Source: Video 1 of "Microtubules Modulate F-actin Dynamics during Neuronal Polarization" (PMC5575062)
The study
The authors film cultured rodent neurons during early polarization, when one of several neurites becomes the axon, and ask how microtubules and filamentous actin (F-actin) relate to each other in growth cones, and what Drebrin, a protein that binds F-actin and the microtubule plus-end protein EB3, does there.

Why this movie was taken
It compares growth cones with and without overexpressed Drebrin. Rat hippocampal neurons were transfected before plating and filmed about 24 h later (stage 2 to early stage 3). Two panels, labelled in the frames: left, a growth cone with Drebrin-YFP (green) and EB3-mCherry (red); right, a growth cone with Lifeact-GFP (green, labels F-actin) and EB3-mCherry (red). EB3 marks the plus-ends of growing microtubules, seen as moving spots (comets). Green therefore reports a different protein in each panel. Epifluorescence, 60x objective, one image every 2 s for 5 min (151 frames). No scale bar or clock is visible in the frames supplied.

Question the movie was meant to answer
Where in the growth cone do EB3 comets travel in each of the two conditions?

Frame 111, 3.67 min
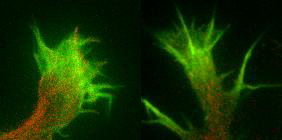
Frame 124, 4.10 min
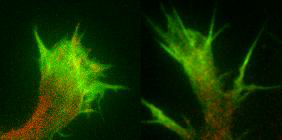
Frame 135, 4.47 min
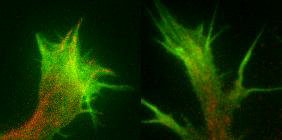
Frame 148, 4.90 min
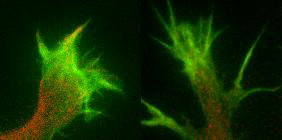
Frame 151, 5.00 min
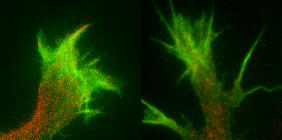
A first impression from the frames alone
EB3 becomes a long continuous lining of the merged protrusion rather than a short comet. Frames: from about 4.40 min EB3 extends along two neighbouring filopodia, and after they close together it covers much of the outer protrusion up to the tip. Established: a single plus-end normally gives a short comet, and Drebrin binds EB3. Inference: this could be a bundle of several growing microtubules captured together, EB3 binding the lattice because of overexpression, or EB3 recruited along F-actin by abundant Drebrin. The last would mean that part of the EB3 signal in filopodia is not microtubule growth, which matters for how the whole movie is read.

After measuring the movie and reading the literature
Converging microtubule tips mimic a continuous EB3 lining
In one neuron growth cone with extra Drebrin, a long red streak that appears when two thin protrusions merge is best explained by several microtubule tips arriving side by side, because the red pattern moves outward while the Drebrin pattern moves inward.

The first reader saw EB3 turn from a short comet into a long lining as two protrusions merged on the Drebrin-overexpressing growth cone, and asked whether part of that signal is EB3 stuck on actin by Drebrin. The two decisive tests, tubulin imaging and blocking microtubule growth with Drebrin overexpressed, are not available. No other opened movie combines EB3 with overexpressed Drebrin (0 of 5). Everything below is one event in one cell.

The event is real. Two bright red strands in neighbouring filopodia, resolved in frames 133-139, close into one curved protrusion. Connected EB3 objects, typically 13-17 px earlier, reach 38-46 px in most frames around the merger. 'Lining' is too strong for the bright part: 19-23 px at half height in frames 145-151, against 9-16 px for ordinary comets in this cone. A weak tail persists to frame 150 and is broken only in frame 151.

Growing microtubules and growth-cone actin normally move in opposite directions, so direction is informative. In the outer protrusion during frames 133-151 the red pattern shifts outward by 2, 3 and 4 px at lags of one, two and three frames; the Drebrin pattern shifts inward by 1, 3 and 6 px. At matched Drebrin brightness, red is 47-49 ahead of the front and 108-135 behind it, from few pixels. Drebrin-rich processes on the right stay mostly low in EB3. Several separate outward streaks appear in the kymograph. This favours overlapping microtubule ends over EB3 carried on Drebrin-coated actin.

Some measurements go the other way. The outer contours of green also advance, at 0.35-0.80 px per frame against 1.08-1.19 for red, because the protrusion itself grows. In the last nine frames alone, the direction of raw red is clear only at one lag. Red and green near the tip correlate in time (0.77-0.81). EB3 that exchanges quickly on actin need not move with it. A minor static pool, or a longer EB3 zone on each microtubule, therefore remains possible; EB3 zones of 2.66 um are reported elsewhere, and Eb1 lattice binding is known in neurons.

The paper reports EB3 entry into the periphery under Drebrin overexpression, and its Figure 1b kymograph crosses this protrusion. The merger and the length of the EB3 segment are not discussed in the passages read. Figure 5 tests nocodazole only without Drebrin overexpression.

Seen: EB3 streaks advancing and coming together against inward-moving Drebrin. Untested: microtubules, bundling, and Drebrin as cause. The streak gives no good reason to doubt EB3 as a growth marker here, but it does not exclude a small actin-bound fraction.

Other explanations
1. EB3 recruited along F-actin by abundant Drebrin, about 10% as the main cause. For: Drebrin binds EB3; the temporal correlation and jointly advancing contours. Against: opposite movement of the two patterns in the same window; 2-3 fold EB3 step at matched Drebrin; in the right-hand region at most 4% of pixels of green 60-130 exceed R/G 0.8 in frames 111-151. Rapidly exchanging EB3 on actin would not have to move with actin, so direction alone does not remove this; the matched-green step is the second argument. A minor static pool remains possible.
2. Longer EB3 zone per microtubule or lattice binding from overexpression, about 14% as the main cause, and it may add to the best explanation. For: late segment about 1.5x longer; low-threshold signal persists to frame 150; EB3 zones of 2.66 um in other cells. Against: other comets in the same cell are 9-16 px; rear is faded in frame 151 (one frame only).
3. Compression, chroma blur, bleed-through or thickness alone, about 4%. For: heavy compression; red follows green weakly everywhere. Against: resolved strands; red tripling against 1.3-fold green; opposite movement.

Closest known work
Nearest: PMC5575062 (opened): same cell, same EB3 entry into the periphery; left as new is only the description of one merger with side-by-side EB3 streaks. 
PMC5537610 (opened by keyword): Drebrin and dynamic microtubules in filopodia of prostate cancer cells; EB3 zone 2.66 um against 1.05 um for EB1, so long EB3 zones are ordinary. Differs: cancer cells, antibody staining, no merging. 
PMC8284659 (opened by keyword): Eb1 on neuronal microtubule lattices after Tau loss, more with Eb1 overexpression; precedent for rival 2. Differs: fly and frog, Eb1. 
PMC3956921 and PMC4422745 (opened by keyword): Drebrin phosphorylation, and Drebrin near microtubule tips; both cite Geraldo et al. 2008 for Drebrin-EB3; no merging found in the passages. 
PMC6056669, PMC9917429, PMC9016625 (not opened; title and abstract opening only): microtubule growth, EB1 and structure in growth cones. Geraldo et al. 2008 and Worth et al. known only through citations.

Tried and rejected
Front position from R/G along a tip-anchored path jumped to the tip in frames 133-135, where a separate small comet sat (slope r only -0.24 to -0.27 at two thresholds; -0.87 at the third, from few points); replaced by a fixed lab-frame curve (slope -1.5 px per frame, r -0.90, which still includes jumps at 133-134). Blob length over the whole panel was contaminated by the neurite shaft; replaced by peripheral objects. The green ridge maximum jumps at frame 141, so its slope (0.28) was discarded for cross-correlation. The first direction test pooled the whole path and frames 113-151; it was rerun for the outer protrusion and sub-periods, which kept the result for 133-151 but showed it to be weak in 143-151.

